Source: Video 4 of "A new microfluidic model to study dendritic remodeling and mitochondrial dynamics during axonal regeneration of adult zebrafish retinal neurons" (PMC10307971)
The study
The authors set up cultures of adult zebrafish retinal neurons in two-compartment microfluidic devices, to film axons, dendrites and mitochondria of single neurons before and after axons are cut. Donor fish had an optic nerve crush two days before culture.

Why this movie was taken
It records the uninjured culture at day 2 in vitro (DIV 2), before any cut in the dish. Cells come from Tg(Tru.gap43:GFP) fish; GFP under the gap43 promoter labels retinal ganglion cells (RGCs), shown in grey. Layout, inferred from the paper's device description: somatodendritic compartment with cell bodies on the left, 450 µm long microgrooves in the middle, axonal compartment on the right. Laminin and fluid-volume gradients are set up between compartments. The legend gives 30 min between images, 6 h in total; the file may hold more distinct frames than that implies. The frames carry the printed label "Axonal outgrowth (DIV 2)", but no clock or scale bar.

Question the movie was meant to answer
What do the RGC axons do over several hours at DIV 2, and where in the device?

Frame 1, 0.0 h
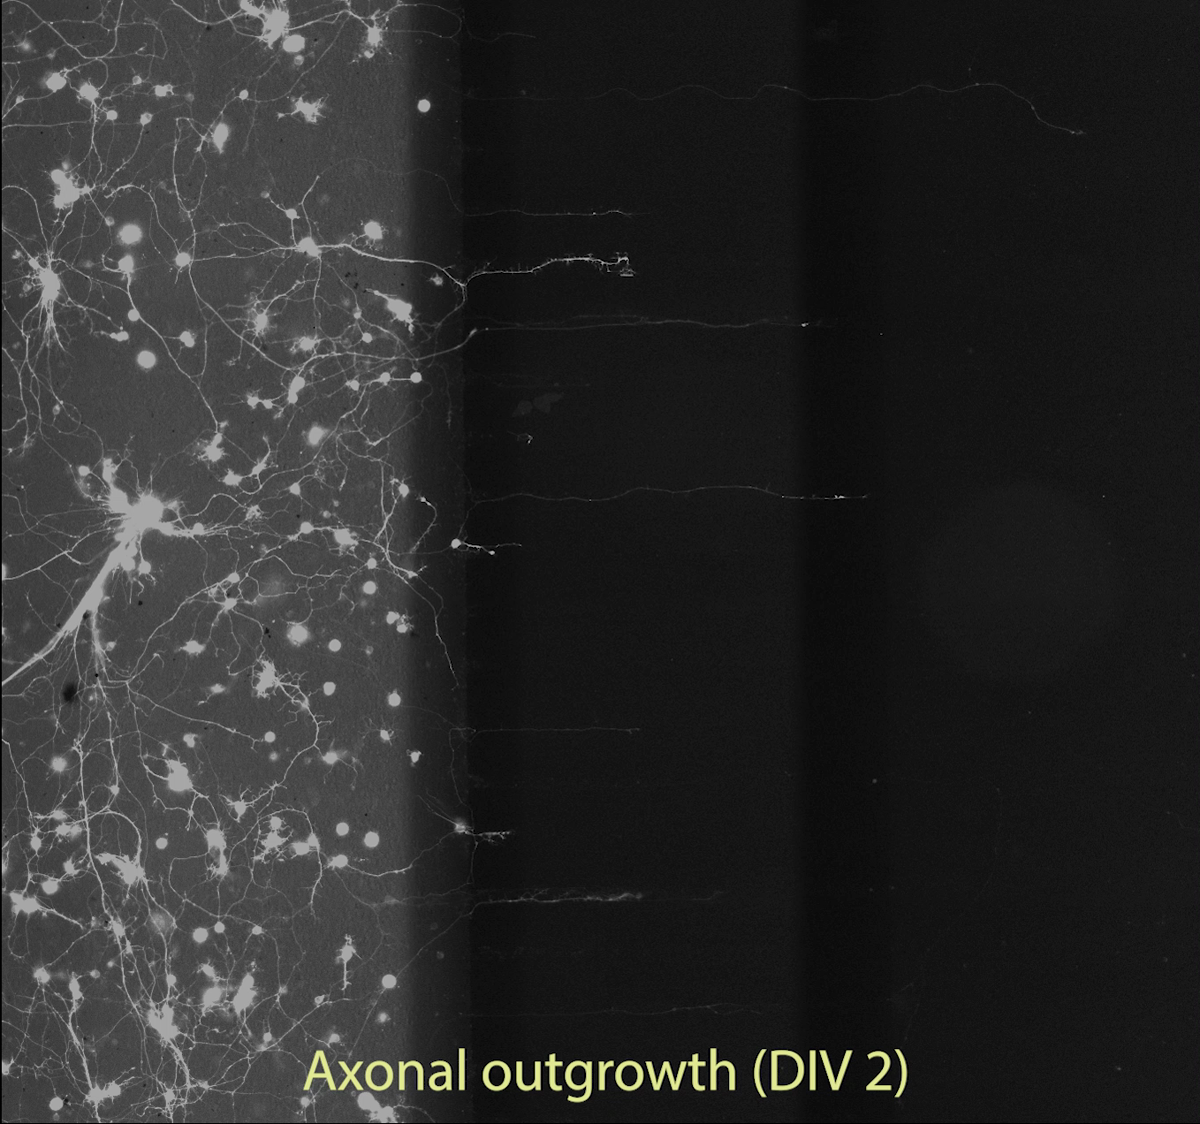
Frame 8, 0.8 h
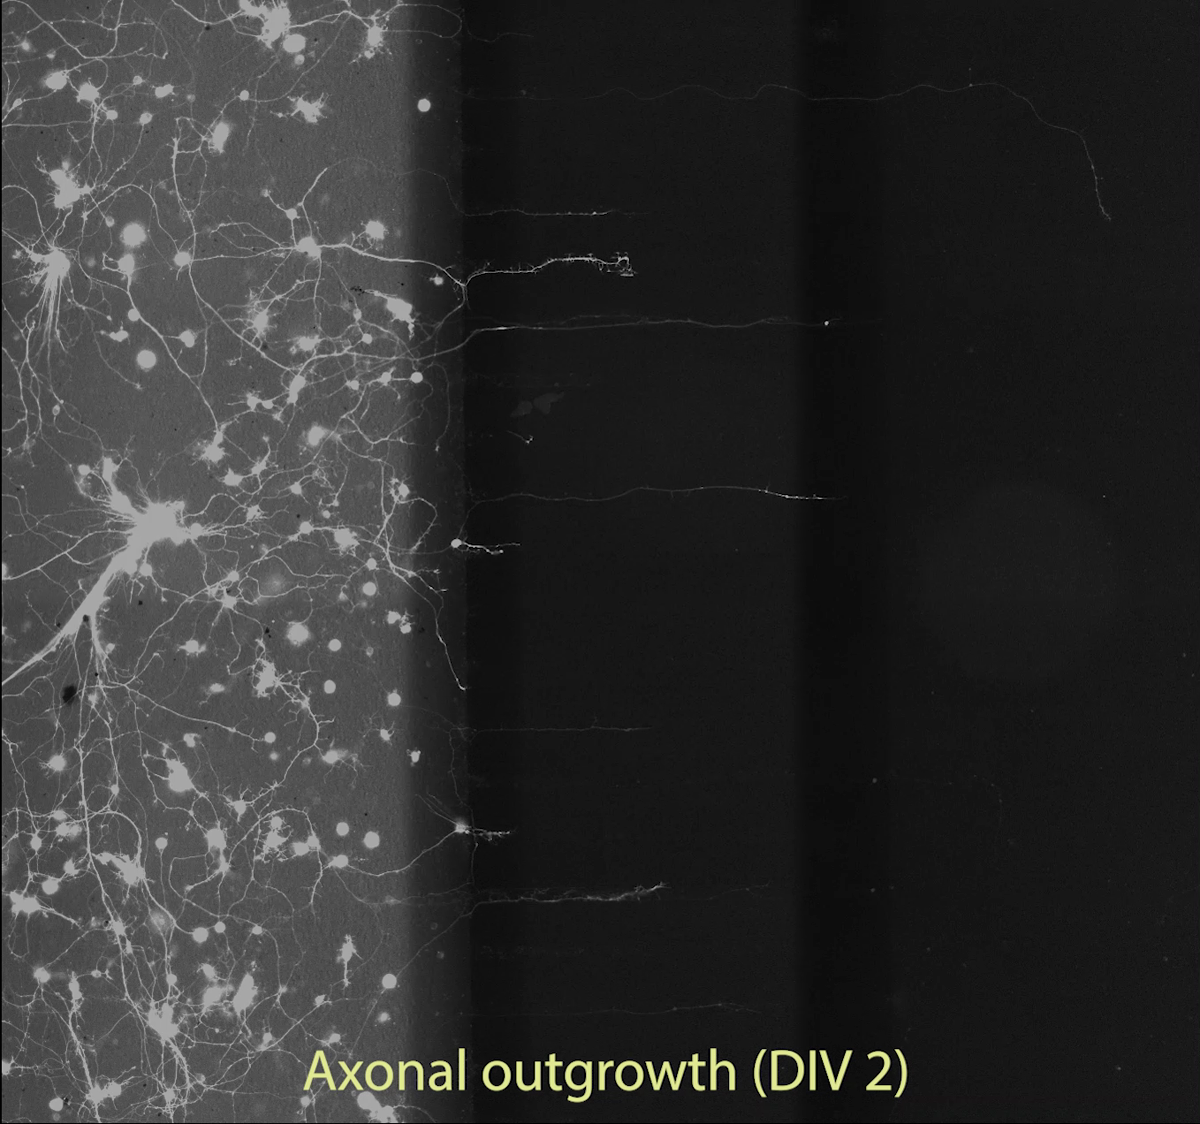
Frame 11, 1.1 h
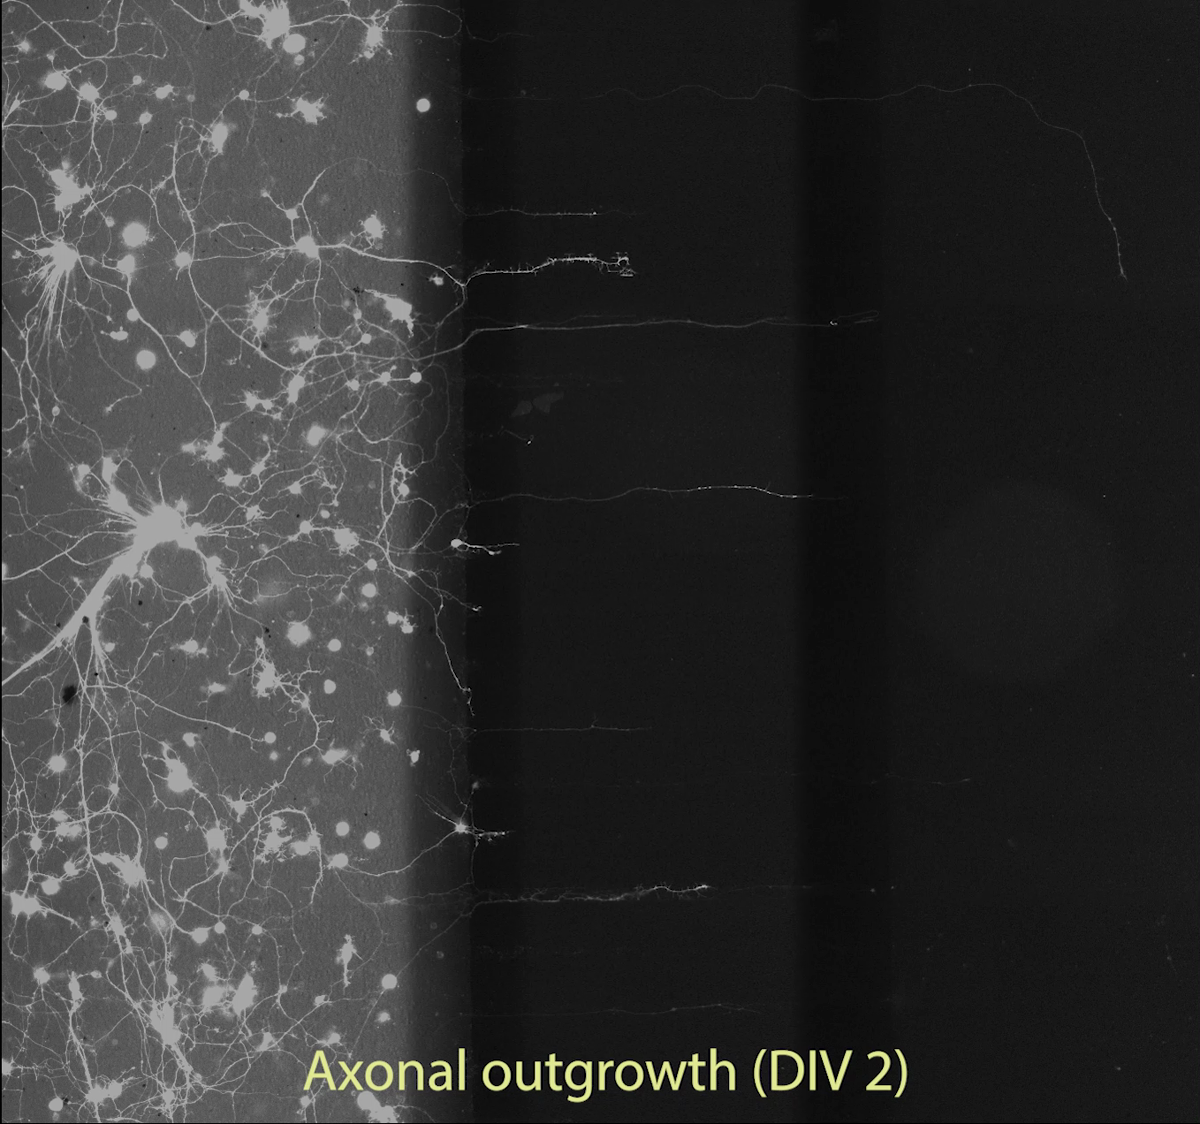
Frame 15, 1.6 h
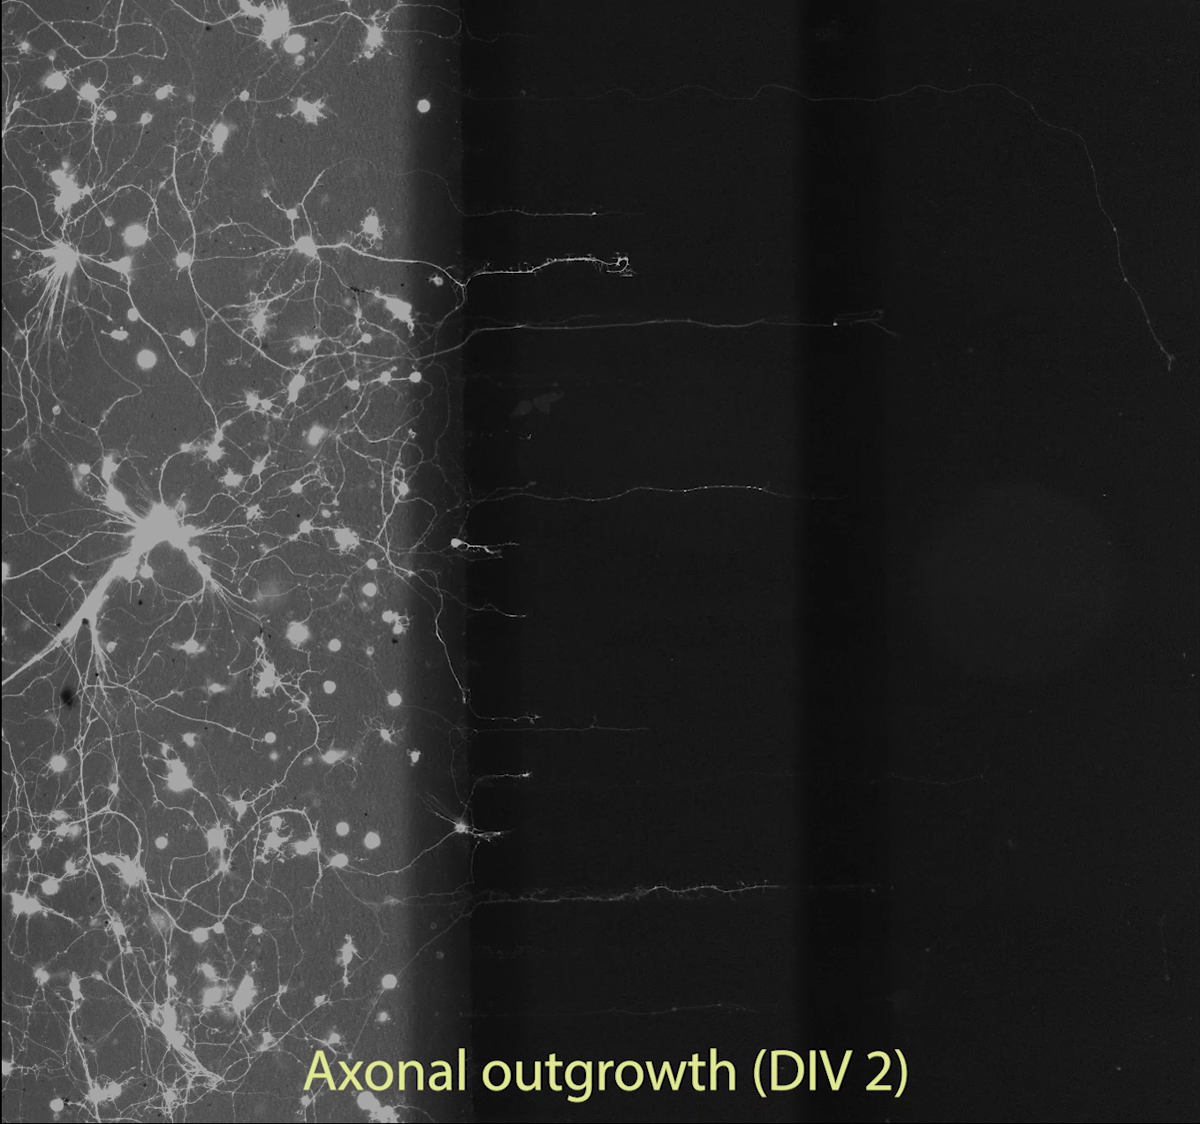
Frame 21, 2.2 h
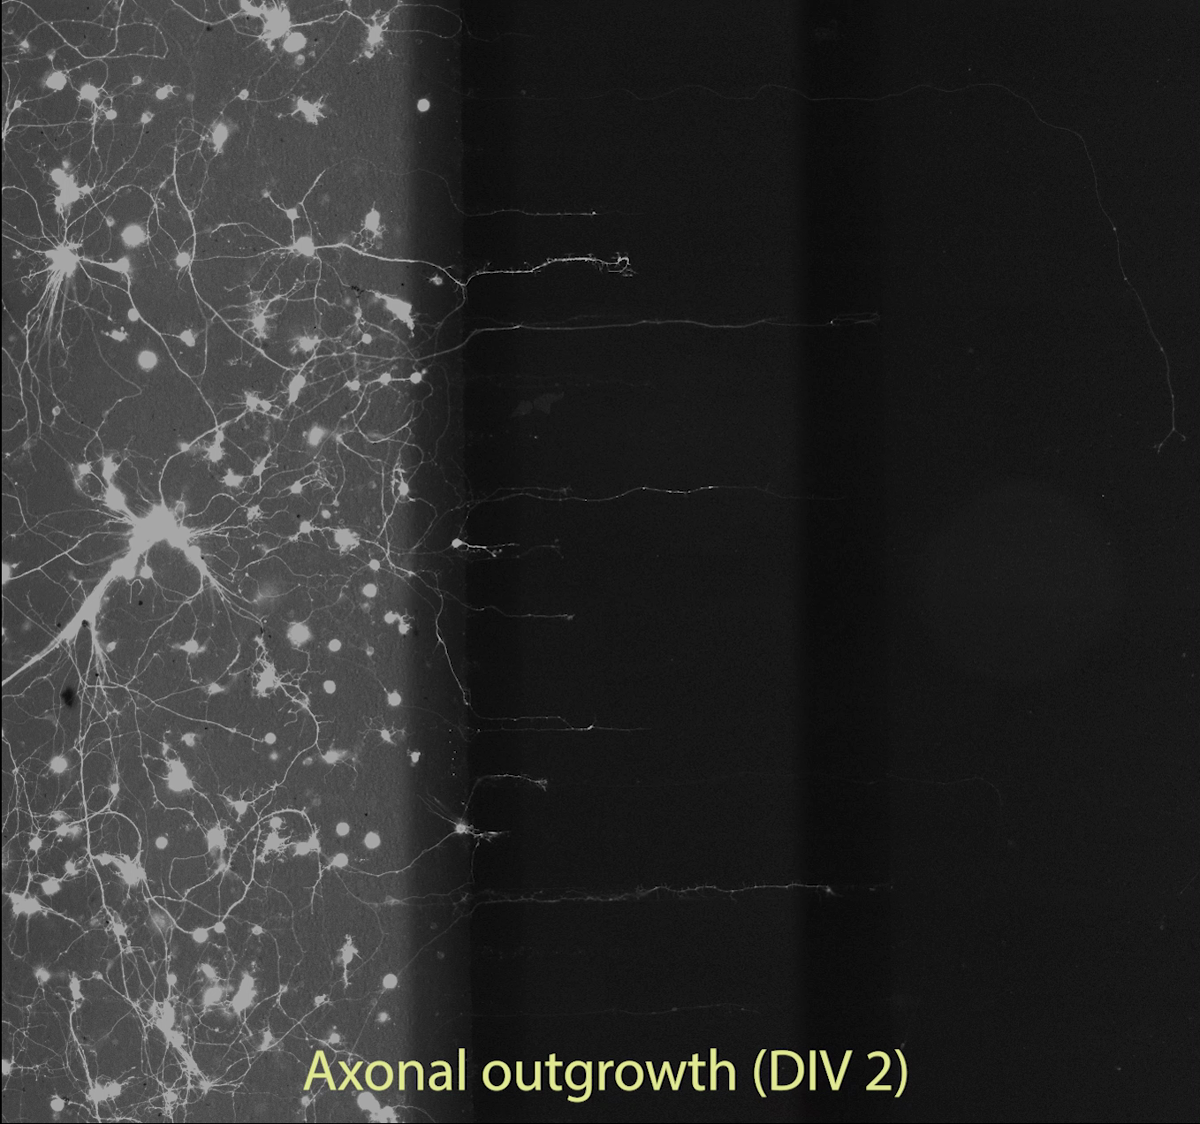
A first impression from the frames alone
An axon withdraws, regrows through its old bend, then departs from the old route and forks. Seen: the outer part of the faintest axon disappears by 1.1 h and leaves a straighter, brighter stub. By 2.2-2.7 h it regrows with a bend at the same place. By 3.8 h it angles outward and forks, and both branches persist. Inference: a residual membrane thread or a laminin feature could guide the first part of the second pass, with the memory lost farther out. This is spontaneous loss and recovery of a long distal segment in an uncut axon, so retraction after a cut in this system needs that baseline. Partial fading of a very dim process is a real alternative for the early loss.

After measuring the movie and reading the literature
An uncut axon vanishes, then its bend returns
In one uncut dish of adult zebrafish eye neurons, one very faint axon lost about 0.2 mm of its far end within an hour, and over the next two hours an axon grew back around the same bend before taking a new route and forking; the movie cannot settle whether it was the same axon or a second one following it.

First, what is not settled. This is 1 axon in 1 movie, at the detection limit. The tests that would decide it (separate labels for axons sharing a groove, shorter intervals, a membrane marker, labelled laminin) cannot be run on this file. So the sequence is seen; the identity of the regrowing axon and the guidance mechanism are not.

What happens. In an uncut dish, a very dim retinal axon leaves a lower groove, bends, and runs back beside the groove exits. Within one hour about 200 um of it is lost: the part beyond the bend becomes undetectable by half an hour, in a poorly compressed image, and then the bend empties. By two to two and a half hours an axon again rounds the bend, mostly within 1-2 pixels of the old ridge. By three hours it has left the old line, and by three and a half to four it forks; both branches grow out of view. The first reader saw this correctly. Only the clock needed fixing: 13 images 30 minutes apart.

What it means. I favour one axon losing and rebuilding its end (55%). The stub brightens after the loss and dims as the axon returns, and no second tip is resolved in the groove. One other uncut axon in this movie withdraws by about 230 um over six hours, with material piling up behind its front and a thin line left on the old course. It does not regrow, so it supports withdrawal, not retracing.

Against this: the stub had not brightened at half an hour, and the groove nearest the exit goes from undetected to detected between 0 and 0.5 h. Both fit the main rival (35%), a second axon advancing over a dying first one, which the paper reports for cut axons. Later a bright neighbour does follow this axon.

Path memory. Outer remnants at one hour have z about 3, but one of those paths gives similar values later, so they are not secure; the bend itself has no clear trace at 1.0-1.5 h. A residual thread is therefore a suggestion. A permanent surface cue alone is less likely, since the shaft later cuts the corner.

Elsewhere. 0 of 3 other movies showed it. The text passages and figures 3-5 do not report it. Regrowth along an old route after axotomy is known in zebrafish, as is spontaneous retraction in embryos. This is a modest new case. Its use is a caution: 2 uncut axons here lost about 200 um or more of bright or visible length, so axon loss after a cut needs an uncut baseline.

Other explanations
1. A second axon advanced along a fading first one (35%). For: from 0.5 h the front can be read as only advancing (about 950, 970, 985, the bend, y 900); the 955-978 gap at 0.5 h has only z 3.1; groove x 800-865 rises between 0 and 0.5 h; the paper describes new axons growing over degenerating ones; a different axon follows this one at 5-6 h. Against: to go from x below 800 to about 950 in 30 min it would need over 150 um in half an hour, then slow to about 20, whereas the paper's exceptionally fast axons make just over 1,000 um in 8 h; the one bright axon seen advancing in that groove row is still at x 630 or less at 6 h.

2. Partial fading or focus loss, no real loss of the bend (5%). Against: at 1.0-1.5 h the stub brightens while the bend falls to z 1.8-2.4, and static debris stays visible. Still possible for the part beyond the bend at 0.5 h.

3. A fixed laminin or surface feature alone sets the bend (5%; it can coexist with either reading above). For: an axon turned there twice. Against: the shaft later cuts the corner and the follower takes that relaxed course. Laminin is unlabelled.

4. Frame reuse or splicing: rejected, repeats are simple holds.

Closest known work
Nearest: PMC10307971 (source, opened at passages): new axons follow degenerating cut axons in the same device. If rival 1 holds, what is left as new is only that this happens without a cut. If one axon did it, what is left is 1 uncut axon re-using about 100 um of its own path on a coated surface.

PMC3780720 (opened at passages): cut zebrafish lateral line nerve regrows along its original path; without Schwann cells many axons miss it. Differs in axotomy and glia.
PMC6531543 (opened at passages): cut zebrafish Mauthner axons regrow along the pre-lesional trajectory. Differs in axotomy and in vivo tissue.
PMC2278142 (opened at passages): uncut embryonic zebrafish growth cones retract, redirect and fasciculate. Same spontaneous retraction, no retracing of a lost path found.
PMC9786993 (search abstract only): migrating cells leave retraction fibres; not axons.

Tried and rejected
Display times rejected for the 30 min interval. A check path z-scores had an unstable baseline and were replaced by a check's displaced nulls. The null SD printout in a check was cut off and is unused. A check window missed the withdrawing control axon (y about 490); a check's front detector jumped on the residual line and was replaced by a check. Far-part values after 3.5 h are discarded because another growth cone enters; the far part also reads z 4.8 at 1.5 h and 4.2 at 3.0 h, so it may be a separate process and is not counted in the lost length. A second advancing tip was sought in the groove and not resolved, but the line there is too dim to exclude one. Video 5 image-change detection caught only 8 images, so absence there is a viewing result. Not run for lack of calls: a count of all uncut axons at risk.

